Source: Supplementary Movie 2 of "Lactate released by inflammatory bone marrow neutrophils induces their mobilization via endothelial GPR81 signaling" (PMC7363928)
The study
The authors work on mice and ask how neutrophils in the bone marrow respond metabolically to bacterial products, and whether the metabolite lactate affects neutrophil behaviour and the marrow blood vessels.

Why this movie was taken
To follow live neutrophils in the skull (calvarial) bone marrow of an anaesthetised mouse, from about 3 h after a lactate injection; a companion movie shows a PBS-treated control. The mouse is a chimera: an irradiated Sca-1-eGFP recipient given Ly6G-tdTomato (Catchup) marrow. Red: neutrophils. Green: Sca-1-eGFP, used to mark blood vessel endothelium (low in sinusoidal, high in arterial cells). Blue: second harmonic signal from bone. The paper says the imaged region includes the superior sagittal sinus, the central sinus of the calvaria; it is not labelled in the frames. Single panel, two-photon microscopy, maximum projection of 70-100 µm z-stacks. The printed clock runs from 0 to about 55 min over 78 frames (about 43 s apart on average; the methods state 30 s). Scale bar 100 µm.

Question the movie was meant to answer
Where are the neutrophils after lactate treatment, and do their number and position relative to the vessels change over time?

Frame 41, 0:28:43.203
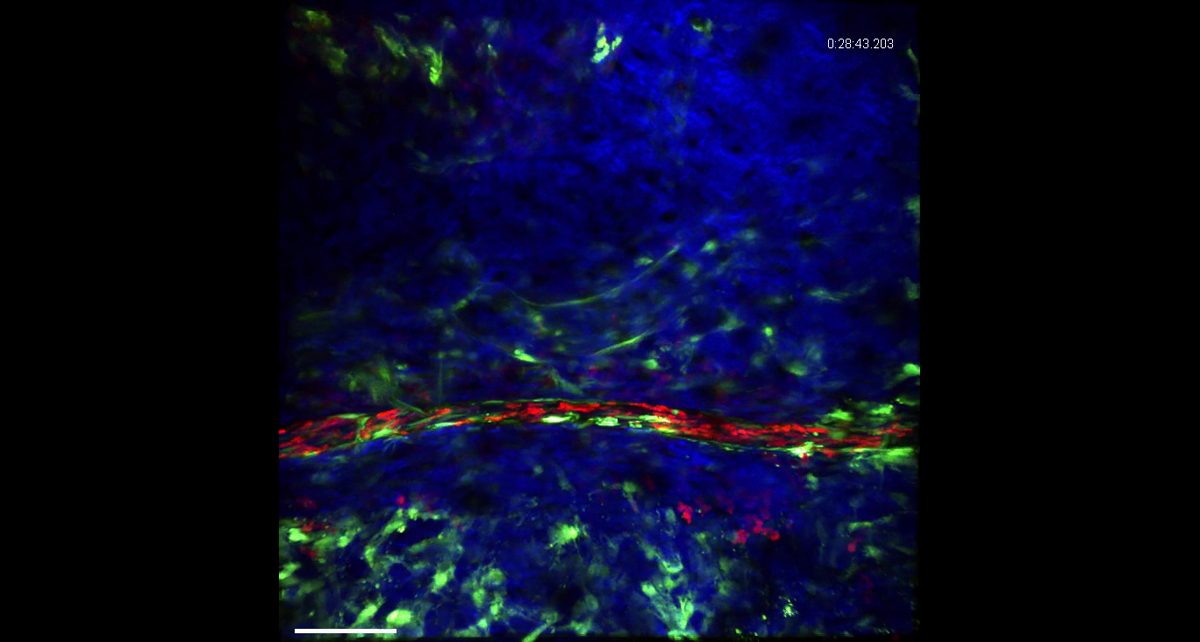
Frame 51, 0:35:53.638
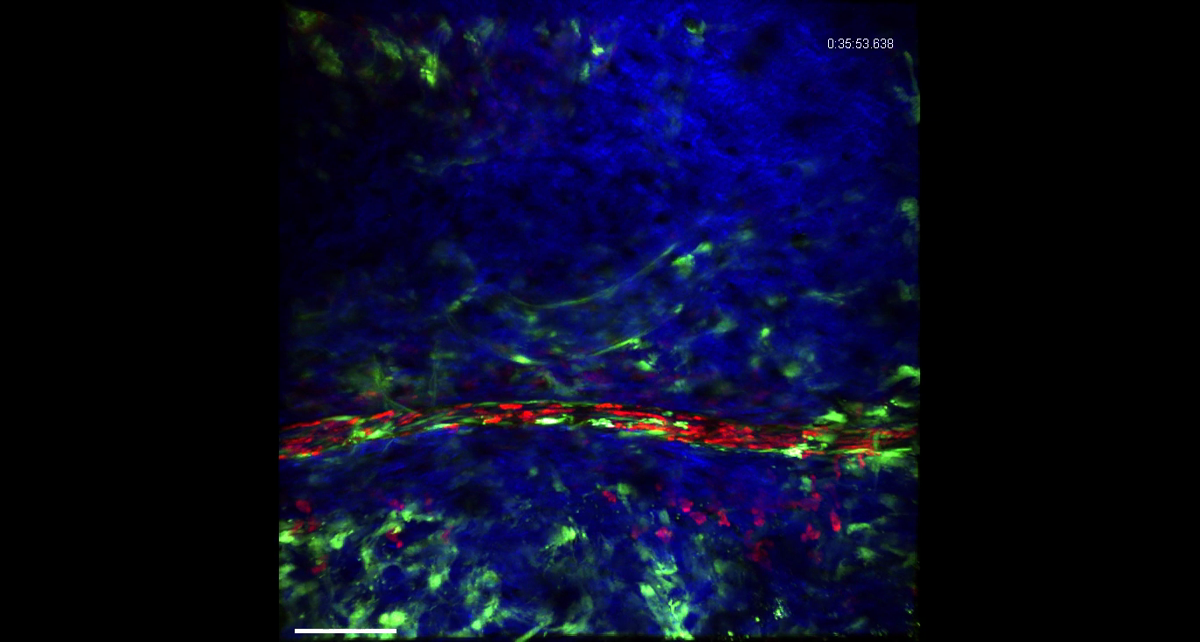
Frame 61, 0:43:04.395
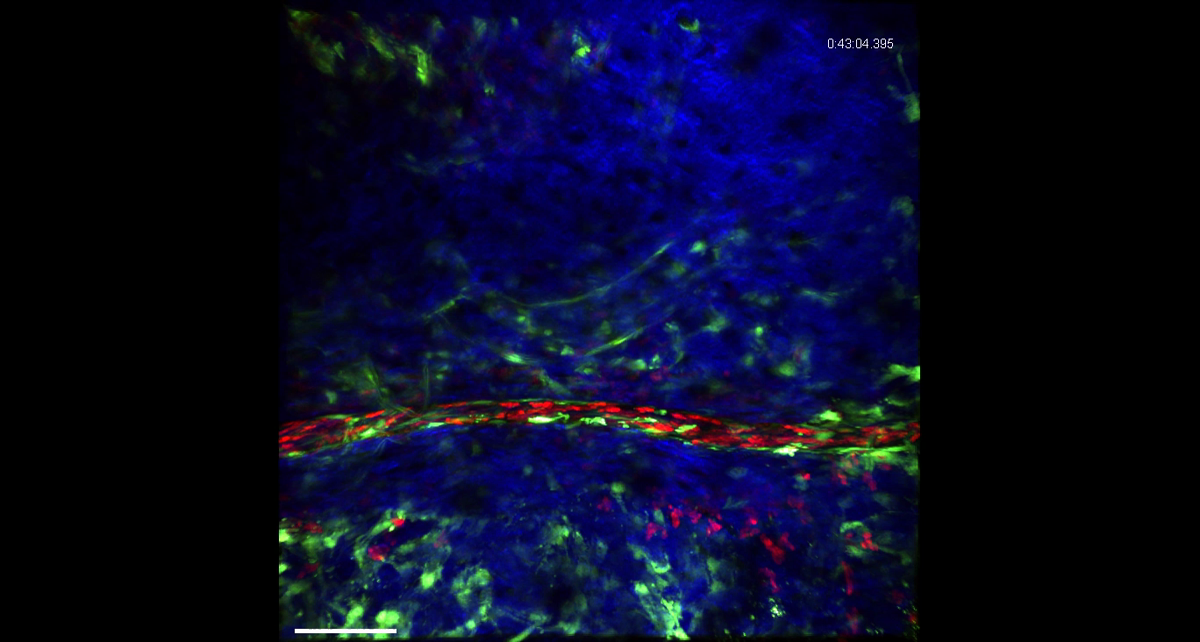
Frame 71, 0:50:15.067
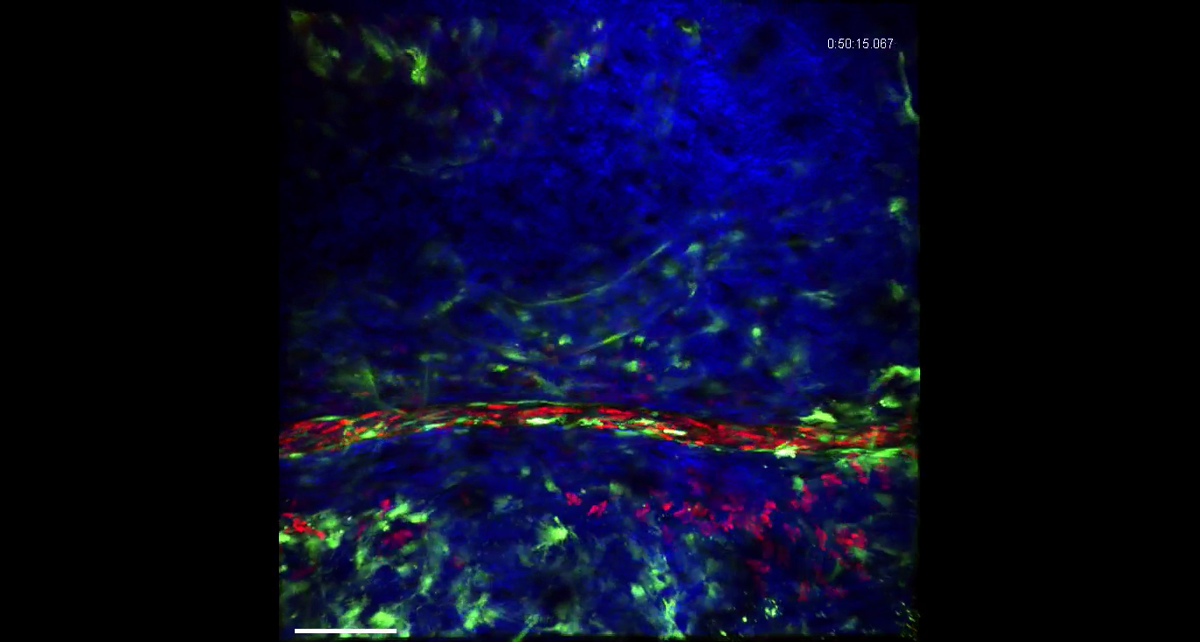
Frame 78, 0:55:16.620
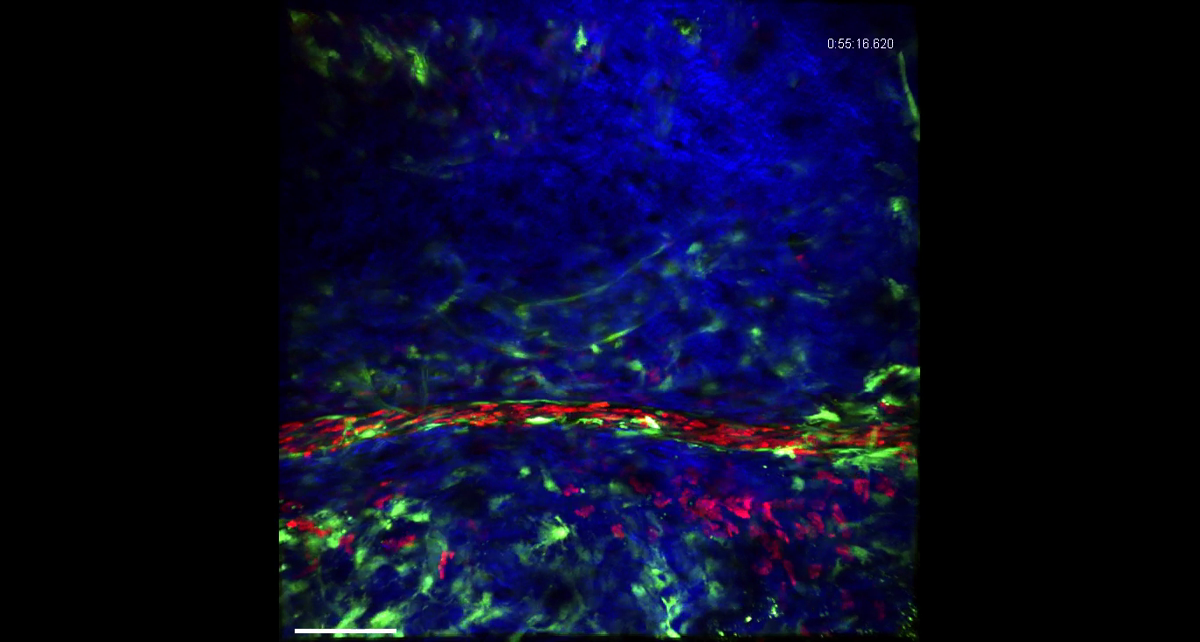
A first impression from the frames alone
Neutrophils repeatedly leave the border at one site and crawl out into the marrow. Seen: from about 31 min neutrophils stretch out at the same part of the border and move away from it at roughly 5-8 µm/min. Others follow at about 39, 47 and 53 min. Known: release from marrow should run toward a vessel. Inference: a local portal, side vessel or matrix track may let neutrophils leave or re-enter marrow after lactate, so lactate could drive two-way traffic rather than only mobilisation. The projection does not show whether a wall is crossed.

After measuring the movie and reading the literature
White blood cells crawl away from skull channel
In one mouse given lactate, neutrophils appear one after another along a roughly 100-micrometre stretch of a crowded skull channel and crawl away from it, with 7 outward and 0 inward automatic line crossings close to that stretch, but the movie cannot show that they cross a vessel wall or that lactate is the cause.

What cannot be tested comes first. The movie is a maximum projection without a lumen dye or wall label, from one lactate mouse. I could not follow any cell from inside the channel, and did not run the tracker on the PBS movie. Wall crossing, origin in the lumen and the role of lactate are therefore untested.

What is seen is real movement. After registering out about 42 px of sideways drift, red processes appear under the lower edge of the crowded channel from frames 43-46. In frames 49-51 two cells stretch into streaks and round up well clear of the border, and more follow until the end. At this stretch, the two nearest lines were crossed 7 times outward and 0 times inward; some crossings may be the same cell. A lagged correlation that treats both directions alike gave an asymmetry larger than all 54 time-shifted controls. Speed near the border is about 6-8 µm/min (inference).

Several results narrow the first reader's account. Exits spread over about 100 µm, with several starting points, and begin before 31 min. Only 1 of 9 listed long outward tracks starts at the edge. Outward movement also dominates elsewhere along the channel, 15 net movers against 2, and 11 of 19 below-edge episodes lie outside this stretch. The right marrow side fills from 0.09 to 19.3% red area, but the left fills too, and the blue signal rises by about a fifth, so depth drift may add to it. A wider pull on neutrophils fits about as well as a special door.

The paper calls the channel a sinus and measures neutrophil volume only inside it, for up to about 30 min (Fig. 2e, Supplementary Fig. 2g-i). I found no mention of cells leaving toward marrow in the passages read. The channel is only 20-27 px wide in red, and could be a sinus, a sheath or a suture cleft.

Cause is open. The PBS channel holds too few cells to be a fair control. Skin was cut for imaging, and calvarial surgery can inflame.

Serial exits at hotspots are known in inflamed venules (PMC9672103, PMC6456621), and return of aged neutrophils to marrow is known. Only the setting is left as new. I rate it a new case of a known kind. The deciding test is 3D tracking with dextran and a wall label in lactate and PBS mice matched for channel load.

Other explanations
1. Cells run inside an unlabelled side vessel. For: shared direction, limited zone; Fig. 2e outlines a branch. Against: cells round up and wander (straightness 0.43-0.83 in nine tracks selected for outward movement); no branch outline in mean green. About 0.15. 
2. Cells rise from or pass at another depth and only overlap the edge in projection, or depth drift reveals them. For: 8 of 9 listed long tracks start away from the edge; dim magenta cells at x 660-760; blue rises 19%. Against: streaks continuous with the edge over several frames at x 820-873. About 0.25. 
3. The channel is a suture or connective-tissue cleft. For: red width only 20-27 px, Sca-1-bright flanks, persistent slow cells. Against: the paper outlines it as sinus. Sampling of 43 s cannot show fast flow, and zero tile motion was not validated on a known moving case, so perfusion is untested. About 0.35, overlapping with the best reading. 
4. Surgery or laser light recruits the cells. For: skin was cut, calvarial surgery can inflame, and outward movement is widespread. Against: PBS had the same preparation without much filling, though with few cells. About 0.45 as cause, overlapping. 
5. Bone hides exits elsewhere. Blue above row 495: 62-78 at x 770-890, 88-105 at 650-770, but 52-69 at 290-410, so only partly. About 0.3 as contributor. 
6. Sideways or vertical drift: rejected after registration. Below 0.03.

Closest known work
Nearest: PMC9672103 (opened, keyword passages). Same: consecutive neutrophils leave the vessel wall in the same area, commonly more than 3, about 2 hotspots per 300 µm. Differs: TNF-inflamed venules of cremaster or ear skin, wall layers labelled. 
PMC6456621 (opened, keyword passages). Same: repeated hotspots by two-photon. Differs: fMLP, CXCL2 or TNF in labelled vessels, not marrow. 
PMC7683517 (opened, keyword passages, review). Same: aged neutrophils return to marrow; G-CSF raises marrow motility to 5 µm/min from 1.5. Differs: no serial exits from a sinus in the passages read. 
PMC8202015 (opened, keyword passages): skull marrow imaging and trafficking; this event not in the passages read. 
PMC5343427 (opened, keyword passages): calvarial surgery can cause inflammation. 
PMC9584042: abstract opening only. 
Left as new: only the place and setting, a neutrophil-crowded skull channel after lactate, in one movie.

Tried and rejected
Drift: not the cause. Single portal: rejected; several points, and outward movement occurs elsewhere too. My earlier wording that the bias is confined to x 760-876: withdrawn, because net movers elsewhere are 15 out, 2 in. Bone gap: fits partly. PBS as a clean negative: rejected, also because a few deep PBS cells move away from the channel, by kymograph, uncounted. Edge-strip map: three long episodes at x 478-523 and 719-749 are edge failures. Window tracker: C jumped between cells and D hardly advanced. Not run: tracker on PBS, depth-drift test, per-window null, validation of channel flow measure.

